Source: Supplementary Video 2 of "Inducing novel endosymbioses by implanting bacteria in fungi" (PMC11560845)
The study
The authors use a hollow, sharpened microscope probe (FluidFM) to inject bacteria into germlings of the filamentous fungus Rhizopus microsporus, then follow both partners by live imaging. They work with a strain that naturally harbours the bacterium Mycetohabitans rhizoxinica in its cytosol (strain EH) and one that does not (strain NH).

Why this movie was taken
It is part of the basic description of the natural pairing, M. rhizoxinica in strain EH. Grey is the bright-field image, showing the hyphae and their larger contents; green is the GFP signal of a single z-section, marking bacteria that carry cytosolic GFP. Bacteria outside that section may not be seen. Single panel, one frame every 7 s, 99 frames, clock in hh:mm:ss running from 00:00:00 to 00:11:26. Scale bar 20 µm. The caption does not say whether this particular mycelium was injected or how long the bacteria had been inside.

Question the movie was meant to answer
How do the bacteria behave inside the hyphae over time, and how does this compare with the behaviour of the surrounding cytoplasmic contents?

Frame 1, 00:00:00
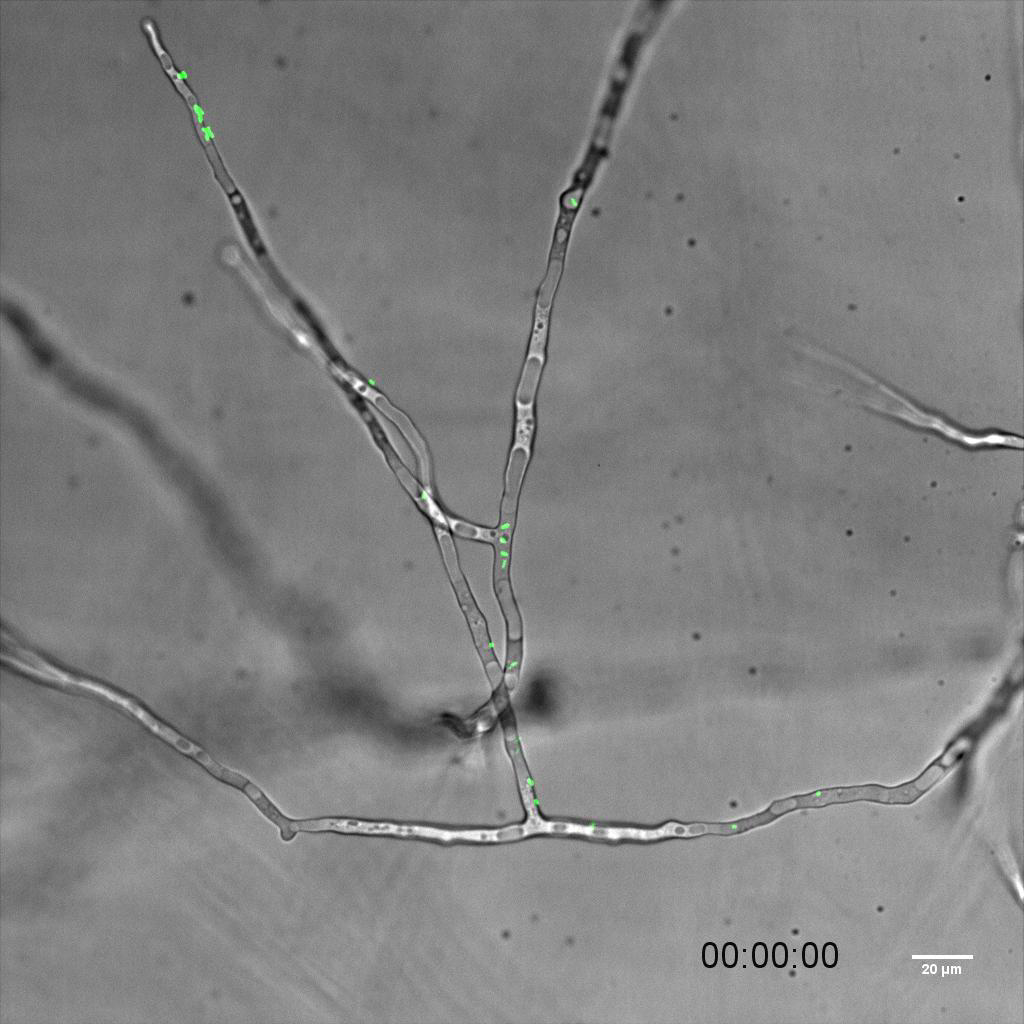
*Rhizopus microsporus* grows as branching hyphae that, in this group of fungi, are largely free of cross-walls, so cytosol, organelles and any resident bacteria can share one continuous tube. In such hyphae, pressure-driven bulk flow and motors on the cytoskeleton carry material toward growing tips and back. *Mycetohabitans rhizoxinica* lives in this cytosol. Elsewhere it is known to supply the toxin rhizoxin and to be required for the host's asexual sporulation, so it has to spread through the mycelium to reach new spores. The movie tests whether the bacteria ride along with the cytoplasm or move independently, with vacuoles and granules as built-in tracers of flow.

At the start the fungus looks structurally intact. Long, smooth-edged compartments, probably vacuoles, fill most of the width of the roughly 6 µm hyphae, separated by granular cytoplasm with small droplets. The GFP-marked bacteria are sparse: single short rods or small groups, including one group behind a hyphal tip and a loose file of four beside a branch junction. They are not packed into one mass, and many hyphal stretches show none, though this section misses bacteria at other depths. A few signals sit at or just beyond the hyphal edge, so a slight offset between channels is possible. One frame cannot show whether anything is flowing.

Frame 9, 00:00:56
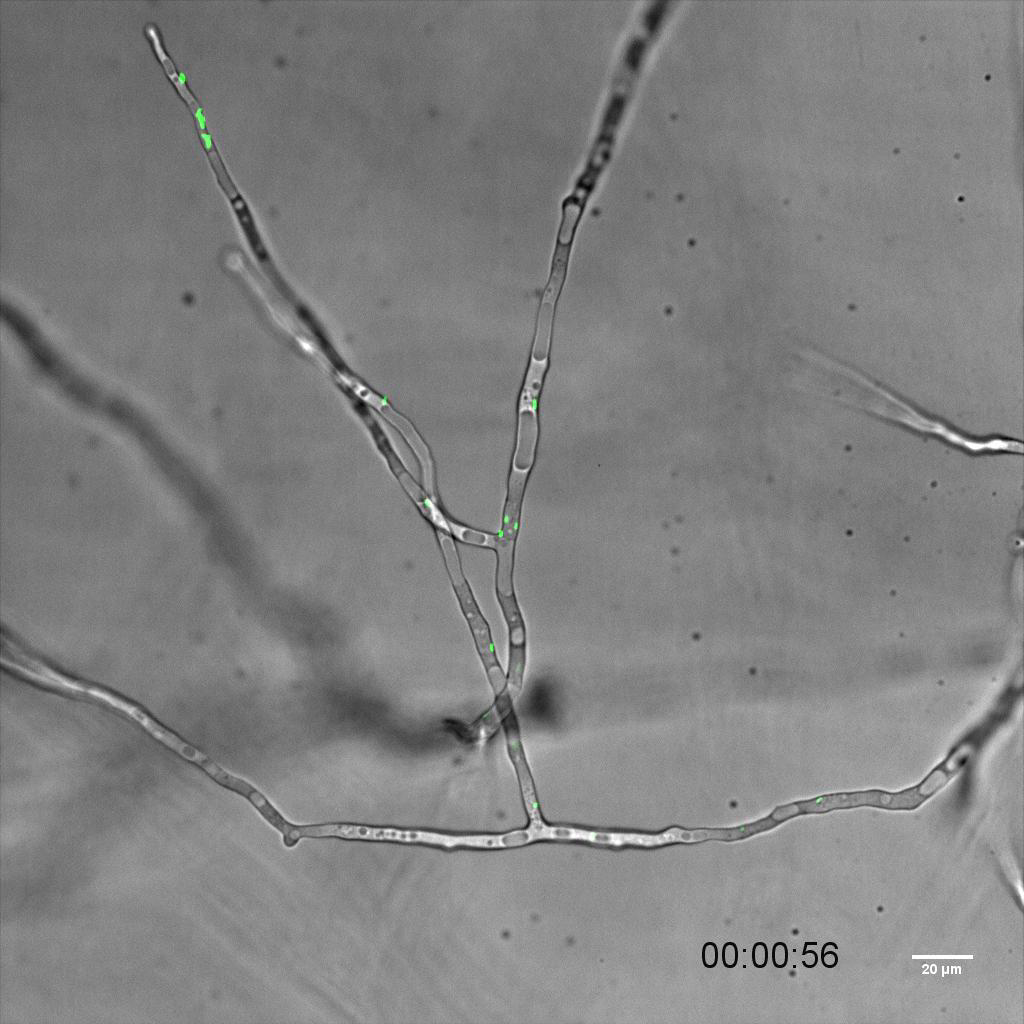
Cytoplasm in the main hypha is streaming, but the bacteria do not all ride with it. Successive vacuoles and the granular plug between them shift together by about 15 µm, away from the lower hyphal crossing, as expected of bulk flow. One rod, probably from the file of four at the branch junction, outruns them. It travels roughly 40 µm in the same direction, squeezing alongside a vacuole to reach the granular cytoplasm beyond, and slows on the way. Its three apparent companions remain near the junction.

Behind the tip of the other hypha, the bacterial group keeps its place once a small drift of the whole field is allowed for, as do several single rods. Motion is therefore local and uneven. The fast rod could be carried in a faster cytoplasmic stream squeezed between vacuole and wall, be pulled by host motors, or move under its own power; its shared direction with the vacuoles makes flow at least a contributor. Rods that disappear may simply have left the section.

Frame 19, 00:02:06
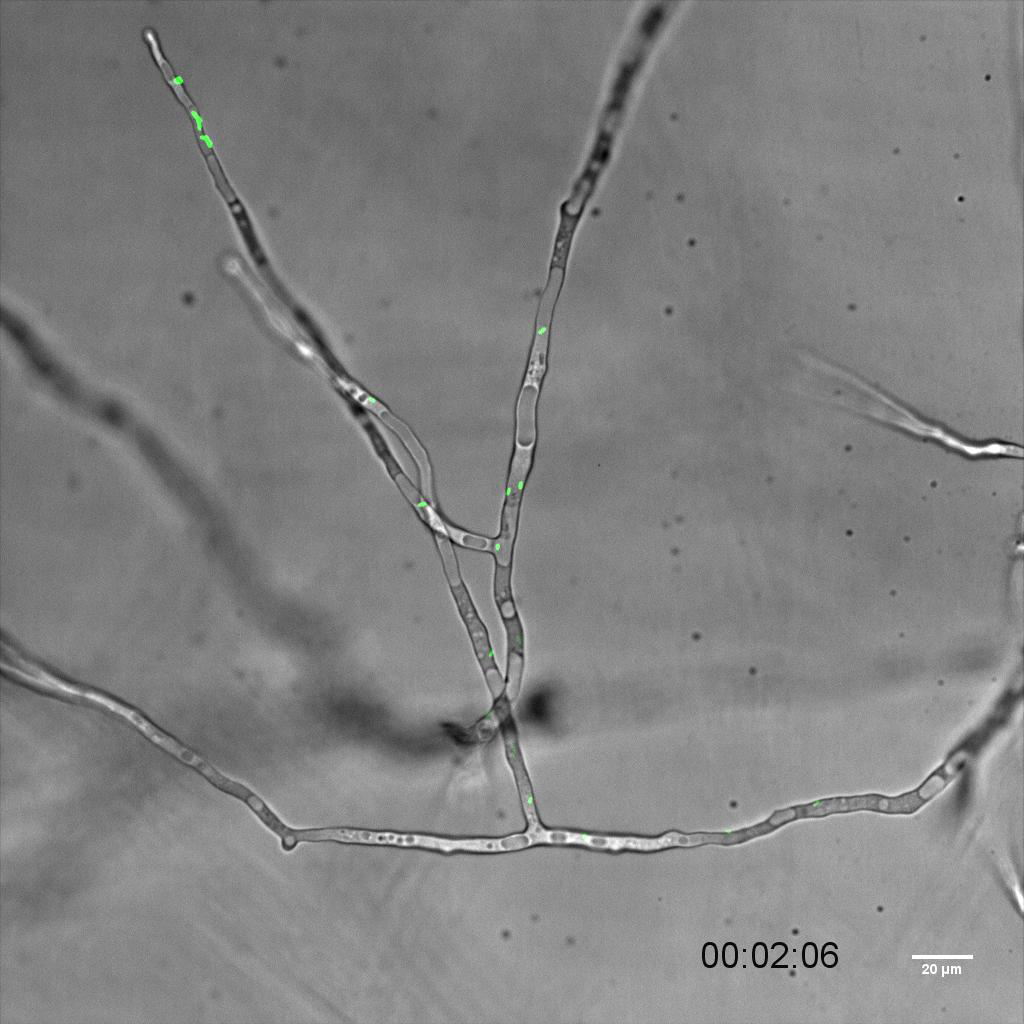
Bulk flow continues along the main hypha and now carries bacteria along at its own pace. Its large vacuole, the granular plug ahead and a small vacuole below the branch junction all advance about 9 µm after drift correction. Two of the three rods left at the junction move the same way by roughly 10-15 µm, close to the vacuoles' displacement, as expected if they are mostly carried passively. The third stays at the junction, shifting only a few micrometres the other way late in the interval, and the vacuole in the side branch barely moves, so this may be a slack pocket beside the stream.

The leading rod again outruns its surroundings, travelling about 25 µm through the plug and alongside the next vacuole, then stalling for the last 20 s or so. The vacuole behind seems to slow then too, which favours flow, perhaps a faster peripheral stream, without excluding motors or self-propulsion. The group behind the other tip only jostles in place.

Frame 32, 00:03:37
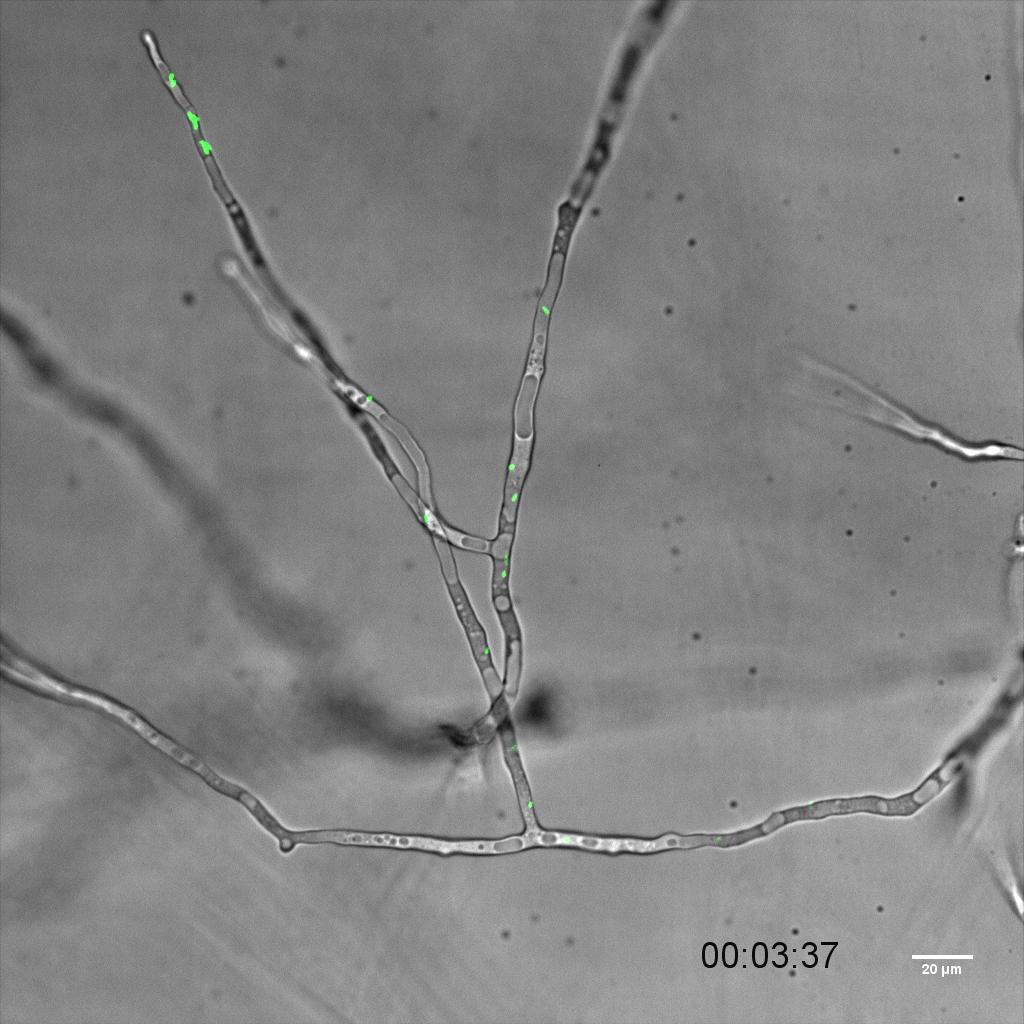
Bulk flow in the main hypha has slowed: after drift correction the vacuoles and granular plug gain only about 3-4 µm in 91 s, against 9 µm in the previous, shorter interval. Against this quieter background bacteria no longer look like passive cargo. The rod at the junction runs back toward the lower crossing, against the residual flow. It covers about 17 µm in 14 s, more than 1 µm/s, reaches the side of the small vacuole and then fades from the section. Around 03:30 two signals appear beside that vacuole and climb roughly 10 µm to just below the junction; whether one is the returning runner cannot be told.

The leading rod holds still for about 30 s, drops back about 8 µm to the plug within 7 s, then see-saws in steps of several micrometres with a net gain of about 14 µm. The vacuole behind it shows no matching reversals. Behind that vacuole, two neighbouring rods separate to about 10 µm apart, one advancing and the other retreating.

This weakens my earlier reading that flow explains the leading rod's stalls. Independent movement, by host motors or self-propulsion, becomes more plausible, though local counterflow around the vacuoles could also part neighbours. The group behind the other tip still only jostles, so mobility differs between regions.

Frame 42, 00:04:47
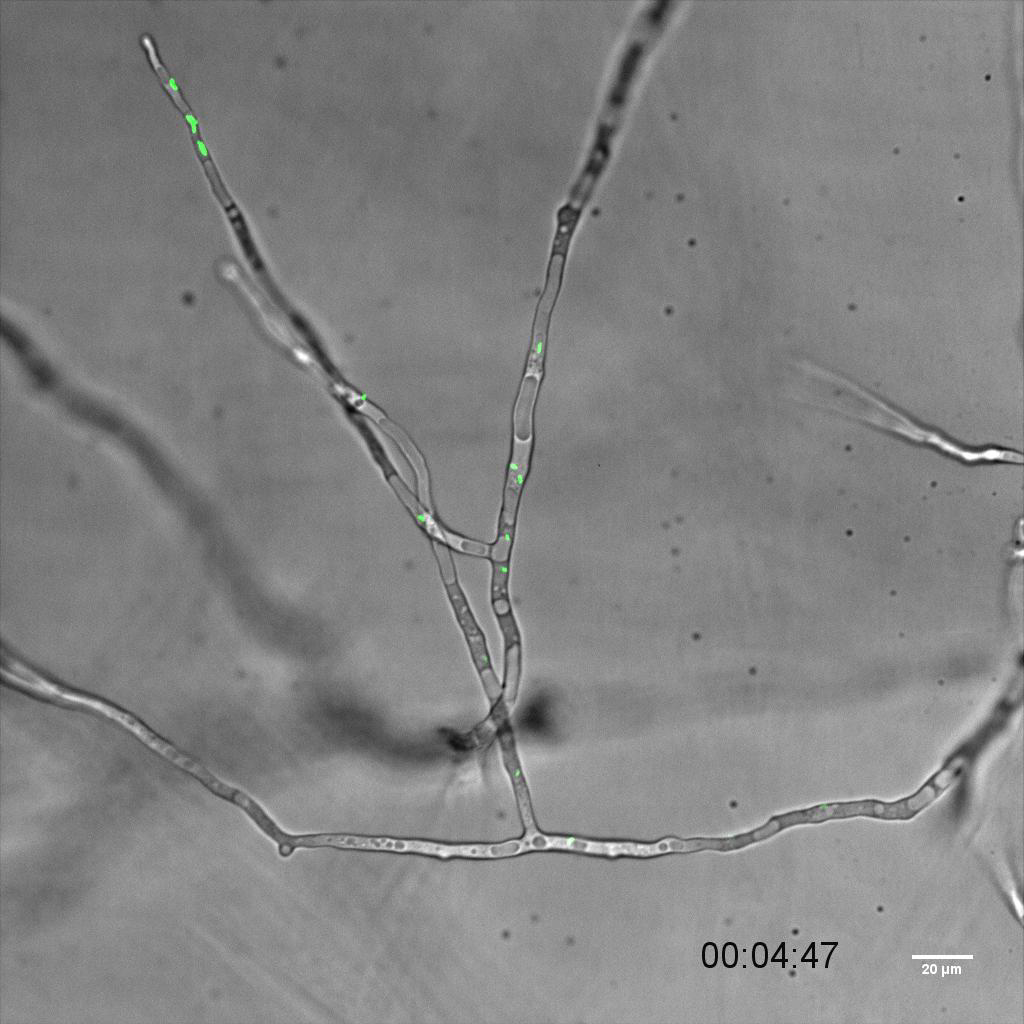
Bulk flow in the main hypha has essentially stopped, yet several bacteria still make runs of many micrometres in both directions. After drift correction, the large vacuole, the granular plug ahead and the small vacuole below the branch junction each move by less than about 1 µm. The leading rod nonetheless runs back roughly 13 µm to the edge of the plug within the first 14 s, most of it in the first 7 s, then stays there. That is too far for diffusion of a rod-sized particle in crowded cytoplasm. In the stem below the hyphal crossing, what is probably one rod advances about 12 µm, then holds.

The two rods that had separated behind the large vacuole both advance and come to lie side by side. One then darts to the vacuole's edge as the other drops back, and seconds later both lie farther back, the first having retreated about 8 µm. Two rods near the junction also move apart.

Independent transport, by host motors or self-propulsion, is now the stronger reading. A local eddy that the vacuoles do not register cannot be excluded, but the pair's opposite moves count against it. The group behind the other tip only jostles, so the bacteria are not all mobile.

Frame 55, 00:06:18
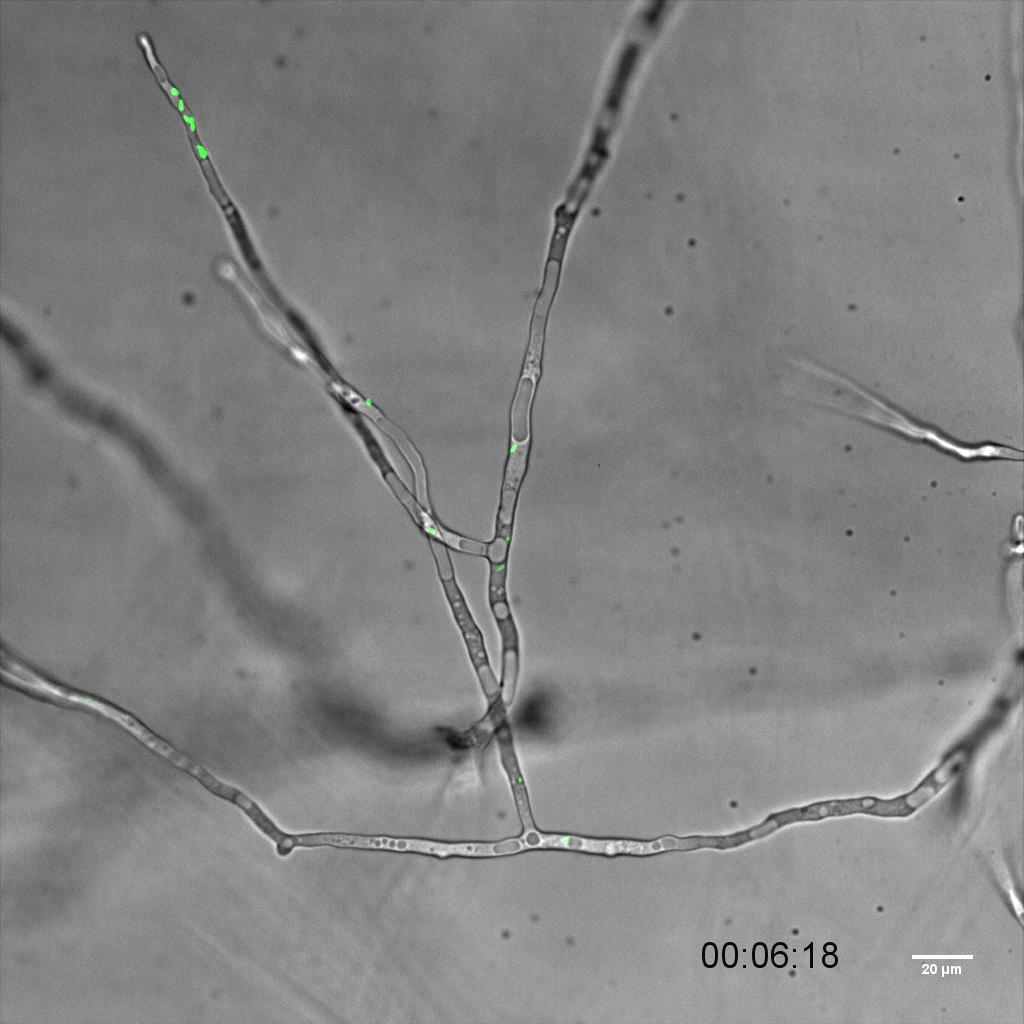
Bulk flow in the main hypha remains stalled, the vacuoles shifting by only 1-2 µm after drift correction, but bacteria now make some of their longest runs so far. One of the two rods behind the large vacuole advances about 10 µm in the first 14 s and settles at the vacuole's edge for over a minute. Its neighbour first drops back a few micrometres, then runs about 15 µm forward and reaches the other side of the same edge by 05:15. After 05:29 it turns and travels back about 30 µm in roughly 30 s, past a smaller vacuole to just above the junction, while the first rod stays put. A shared eddy should have carried both, so this favours independent transport.

The leading rod holds at the plug until 05:36, then darts about 21 µm tipward in 14 s, near 2 µm/s in the first half. It fades alongside the next vacuole, probably leaving the section. One junction rod moves back about 13 µm to join the other below the junction.

At the left crossing, a rod shifts up to 10 µm, then partly returns. The group behind the other tip rearranges within a few micrometres, showing four signals instead of three, which need not mean division. Movement is evidently intermittent: long holds alternate with runs lasting seconds.

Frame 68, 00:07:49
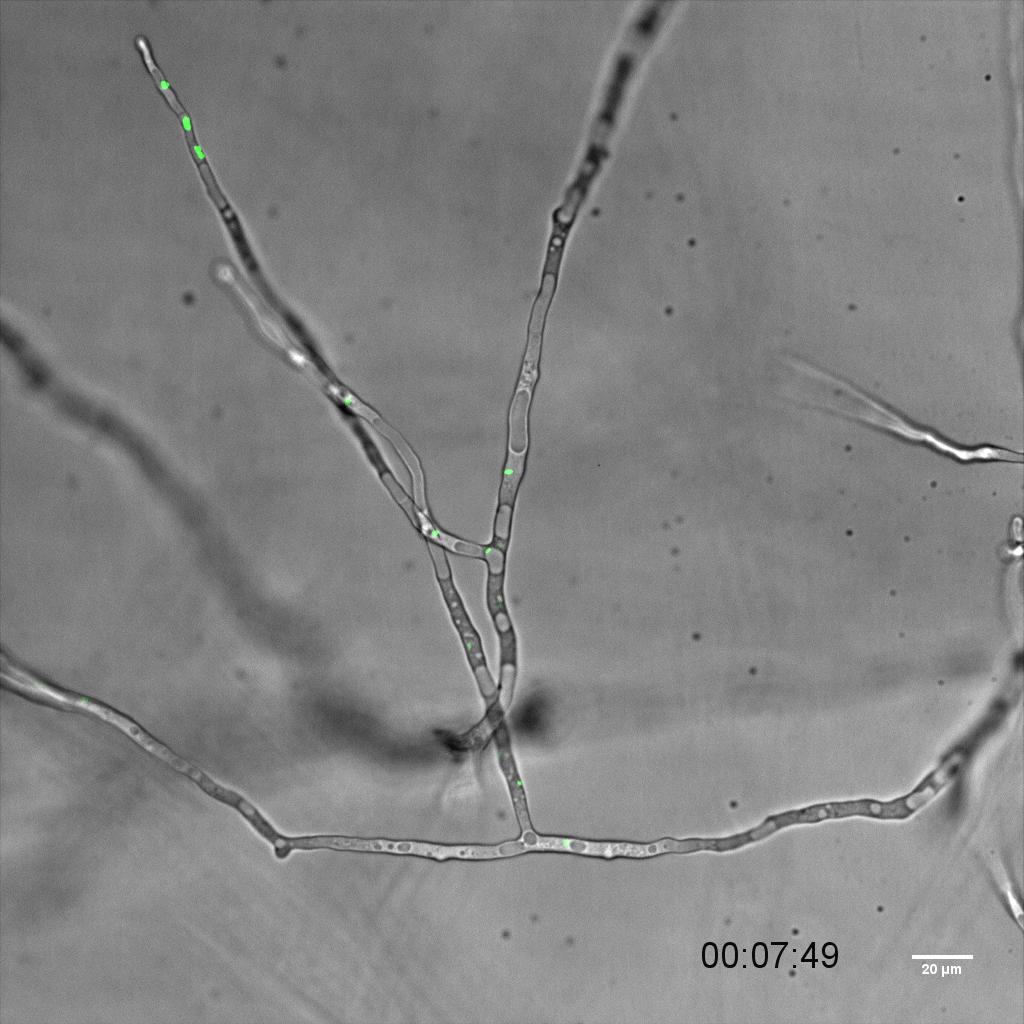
Cytoplasm in the main hypha makes a small reversal, while the rod waiting behind the large vacuole makes two separate excursions much larger than its surroundings. After drift correction, the large vacuole, the plug and the small vacuole below the junction end about 3 µm back toward the lower crossing. The rod sits at the vacuole's edge until about 06:46, backs off roughly 9 µm within the next 14 s, returns to the edge by 07:07, retreats about 12 µm by 07:21, then recovers about 4 µm. Such quick reversals, with the vacuole creeping only slowly one way, fit independent transport better than backflow. Any obstruction or loss of motor attachment was thus temporary.

At the junction, a rod appears beside the vacuole at the side-branch mouth by 06:46, probably having moved up from below, and stays there. Another, just above the junction, probably darts about 7 µm up beside the smaller vacuole and back within 14 s. In the branch at the left crossing, a rod backs up a few micrometres, then advances about 10 µm tipward. Even the tip group loosens: its foremost signal advances about 4 µm, so those bacteria are not fixed in place.

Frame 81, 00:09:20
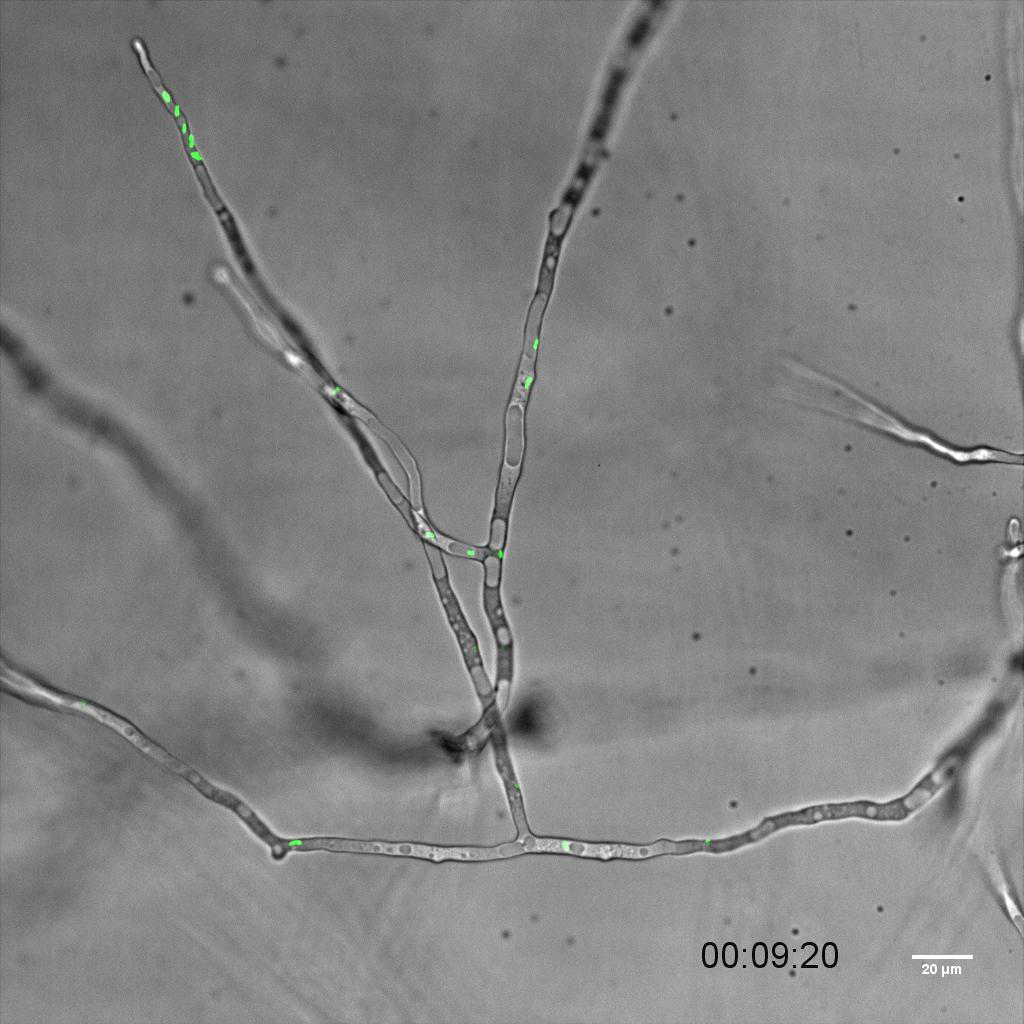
One bacterium now gives the movie's clearest case of long-range independent transport. In the lower-left hypha, a single elongated signal travels about 80 µm between 08:03 and 09:20, rounding the bend, while nearby vacuoles and droplets stay within about 2 µm after drift correction. It covers about 1.5 µm/s at first, then mostly 0.6-0.9 µm/s, within reach of fungal microtubule motors. Self-propulsion or actin-based movement, known in related *Burkholderia*, cannot be excluded.

In the main hypha, vacuoles creep back about 4 µm, but the rod behind the large vacuole retreats about 28 µm after 08:17, slipping past a smaller vacuole to the branch junction. Backflow explains only a fraction. From the tipward side a rod arrives at 08:24 and runs about 22 µm back to the plug in 21 s, then creeps into it; a second follows it down from 09:13. One may be the leading rod lost earlier on its way tipward. The rod at the side-branch mouth moves 4-5 µm into the branch while the vacuole there shifts less than 1 µm, so it too is not simply carried.

The tip group now shows five signals in a file; unmasking explains this better than division within 91 s.

